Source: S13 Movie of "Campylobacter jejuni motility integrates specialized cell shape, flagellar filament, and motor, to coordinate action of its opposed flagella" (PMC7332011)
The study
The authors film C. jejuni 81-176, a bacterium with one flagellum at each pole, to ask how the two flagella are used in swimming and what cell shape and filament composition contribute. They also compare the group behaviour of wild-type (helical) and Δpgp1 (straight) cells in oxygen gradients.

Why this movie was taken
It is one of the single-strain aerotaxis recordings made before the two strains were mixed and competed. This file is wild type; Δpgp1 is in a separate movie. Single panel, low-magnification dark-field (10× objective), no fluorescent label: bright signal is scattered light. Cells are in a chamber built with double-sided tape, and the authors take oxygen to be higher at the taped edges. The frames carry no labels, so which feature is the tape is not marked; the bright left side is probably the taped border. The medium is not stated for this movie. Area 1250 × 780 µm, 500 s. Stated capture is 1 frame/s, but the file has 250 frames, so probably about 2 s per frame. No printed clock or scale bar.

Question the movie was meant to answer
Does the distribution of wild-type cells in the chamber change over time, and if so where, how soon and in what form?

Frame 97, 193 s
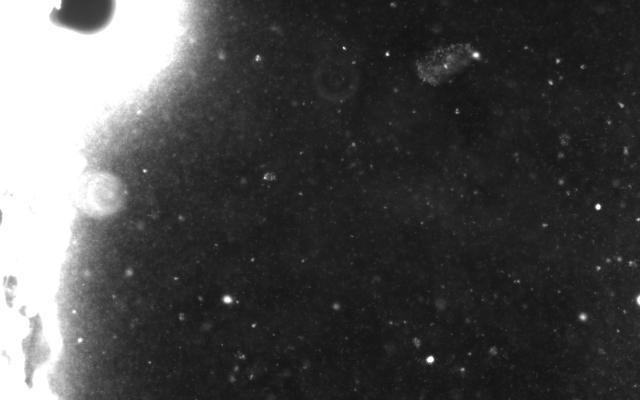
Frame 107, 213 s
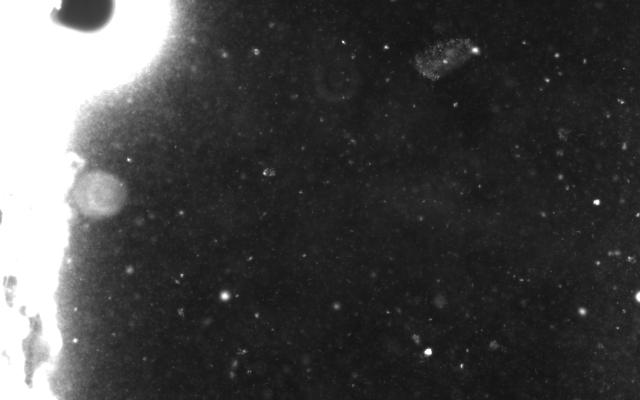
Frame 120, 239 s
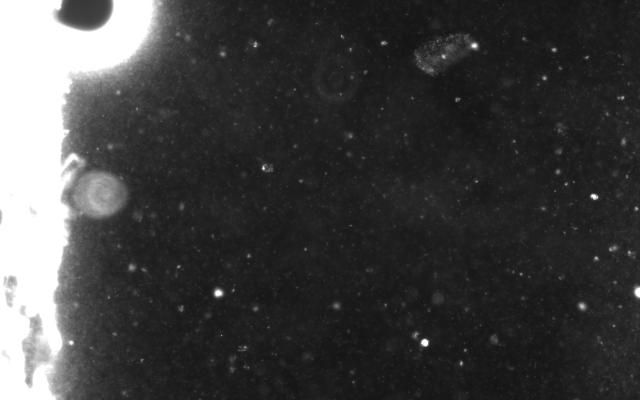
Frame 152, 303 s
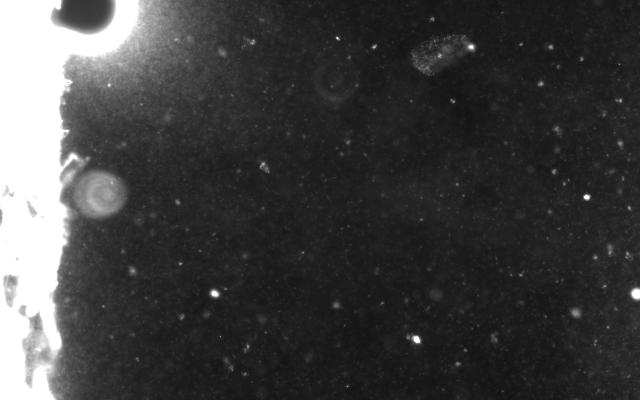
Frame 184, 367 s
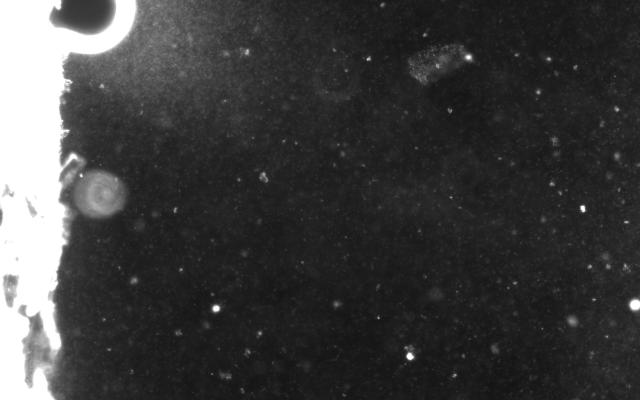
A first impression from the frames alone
The gathered crowd abruptly releases a cloud into the zone it had just emptied. Frames: at 257-271 s the field is nearly clear beyond a compact rim around the bubble. Haze is slight at 285 s, then by 299 s a broad grainy cloud extends inward from the bubble and widens to about 335 s. It has no sharp front, unlike the gathering. Passive specks drift far too slowly to carry it. Knowledge: C. jejuni is microaerophilic, so the same oxygen source could attract or repel cells depending on how much they respire. Inference: the concentrated onset after a quiet hold suggests a collective threshold. Fewer respiring cells may have let oxygen break through, or the cells may have exhausted the local cue. Alternatively, a crowd around the unseen part of the bubble broke up or was carried into view. The background predicts gathering, not release.

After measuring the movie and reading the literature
Bacteria crowded around a bubble suddenly scatter again
In one recording, swimming Campylobacter that had gathered around an air bubble abruptly spread back into the liquid they had just emptied, perhaps because the oxygen that drew them ran low, although oxygen was not measured.

What cannot be tested here comes first: oxygen, single-cell behaviour and the unseen part of the bubble were not recorded, and there is one event in one chamber.

Wild-type Campylobacter first gather at the left border and then shrink to a tight crowd around a partly visible air bubble. At about 260 s this reverses. Haze creeps up along the border in 8 of 8 strips from frames 132-137, and at frames 143-147 the bubble rim abruptly sheds a cloud, brightness beside it going from 74 to 104 in about 8 s. The first reader's observation stands, but there was no quiet hold, and the release has two steps and two places.

The cloud is made of swimming cells. A measure of fast-changing grain that ignores steady glare more than doubles at 90 px from the bubble centre in 3 of 3 sectors, then flattens and widens as undirected swimming would. The rim releases at the same frame in 4 of 4 sectors. Flow did not carry it: debris moved 0.12 um/s, and 0 of 6 specks near the bubble moved outward by more than 3 px, although 4 of 25 over the wider area moved out by more than 5 px. Lamp and focus were steady.

Several measurements leave the cause open. Chamber drift reverses as the slow step begins, and the dark bubble core widens 1-2 px exactly at the burst. Because the rim thins from both sides and the core only regains its pre-crowd size, departing cells explain this better than bubble growth, but a mechanical trigger is not excluded. A shallow late dip beside the bubble, in 1 of 3 sectors by fast grain and exaggerated by background subtraction in haze, leaves repulsion possible.

My preferred inference, at about 45%, is that the crowd used up its oxygen and lost the cue. It is untested.

None of three other movies shows an abrupt release (0 of 3), but none shows a crowded bubble. In one, S15 wild type, the band edge slides out slightly and slowly while the crowd persists.

The passages read in the paper say the swarm persisted; Fig 4 ends at 100 s, and S6 and S7 Figs do not bear on release. Bacteria gathering at an oxygen source and diffusing away when the cue goes is known in Bacillus, and bands vanish at low oxygen in Azospirillum. What is new is one visible two-step release in C. jejuni.

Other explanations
(a) Mechanical or pressure change of the bubble that altered the cue or freed the cells, about 18%. FOR: dark-core edges move outward 1-2 px at frames 143-151; drift reverses at frame 131. AGAINST: outer rim edge ends further in; core returns only to its pre-crowd size, which departing cells explain; 0 of 6 near specks pushed outward.
(b) Attraction turned to repulsion by returning oxygen, about 17%. FOR: background-subtracted haze late peaks away from the bubble (r108-120 in 2 of 4 sectors), and fast grain dips at r66-78 against r90 in 1 of 3 sectors (6.2 vs 8.3). CetZ is proposed to steer C. jejuni from high redox potential. AGAINST: the subtracted background contains the crowd's own halo, so it exaggerates a ring; fast grain is flat or falling outward in 2 of 3 sectors.
(c) Simultaneous break-up of an unseen crowd entering view, about 10%. AGAINST: no lead in the sector nearest the top edge.
(d) Gravity current, about 5%. AGAINST: near specks not carried; their depth is unknown.
(e) Glare, lamp or focus, under 3%. AGAINST: fast grain rises in 3 of 3 sectors with a steady far field.

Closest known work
Nearest: PMC11962504 (passages opened). B. subtilis gathers at oxygen-producing algae, then diffuses outward once the stimulus is gone; at high density motility is lost. Same: gathering, then dispersal. Differs: living source, other species, no abrupt burst at a bubble.
PMC6525433 (passages opened): Azospirillum bands; cites Engelmann's aggregation round air bubbles and bands lost below 0.05% oxygen. Same: a band lost when oxygen is too low. Differs: imposed gas.
PMC3558505 (passages opened): C. jejuni energy-taxis receptors of opposing sign; bulk assays only.
PMC7332011 (source, opened): gathering only.
Left as new: a visible two-step release of gathered C. jejuni from a trapped bubble, once. Other hits were read only as openings.

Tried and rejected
Passive transport of the cloud; lamp, focus, splice; entry from the top of the frame; glare only; simple bubble growth. My first cross-movie refill test was invalid because it caught the gathering itself; it was replaced by a check, which does find the S13 event. My first statement that there is no dip beside the bubble was too strong; checks narrow it. Cell number could not be conserved: the rim saturates and the bubble is partly off frame. The 'quiet hold' is not supported: brightness fell until frame 129-133 and rose at once.

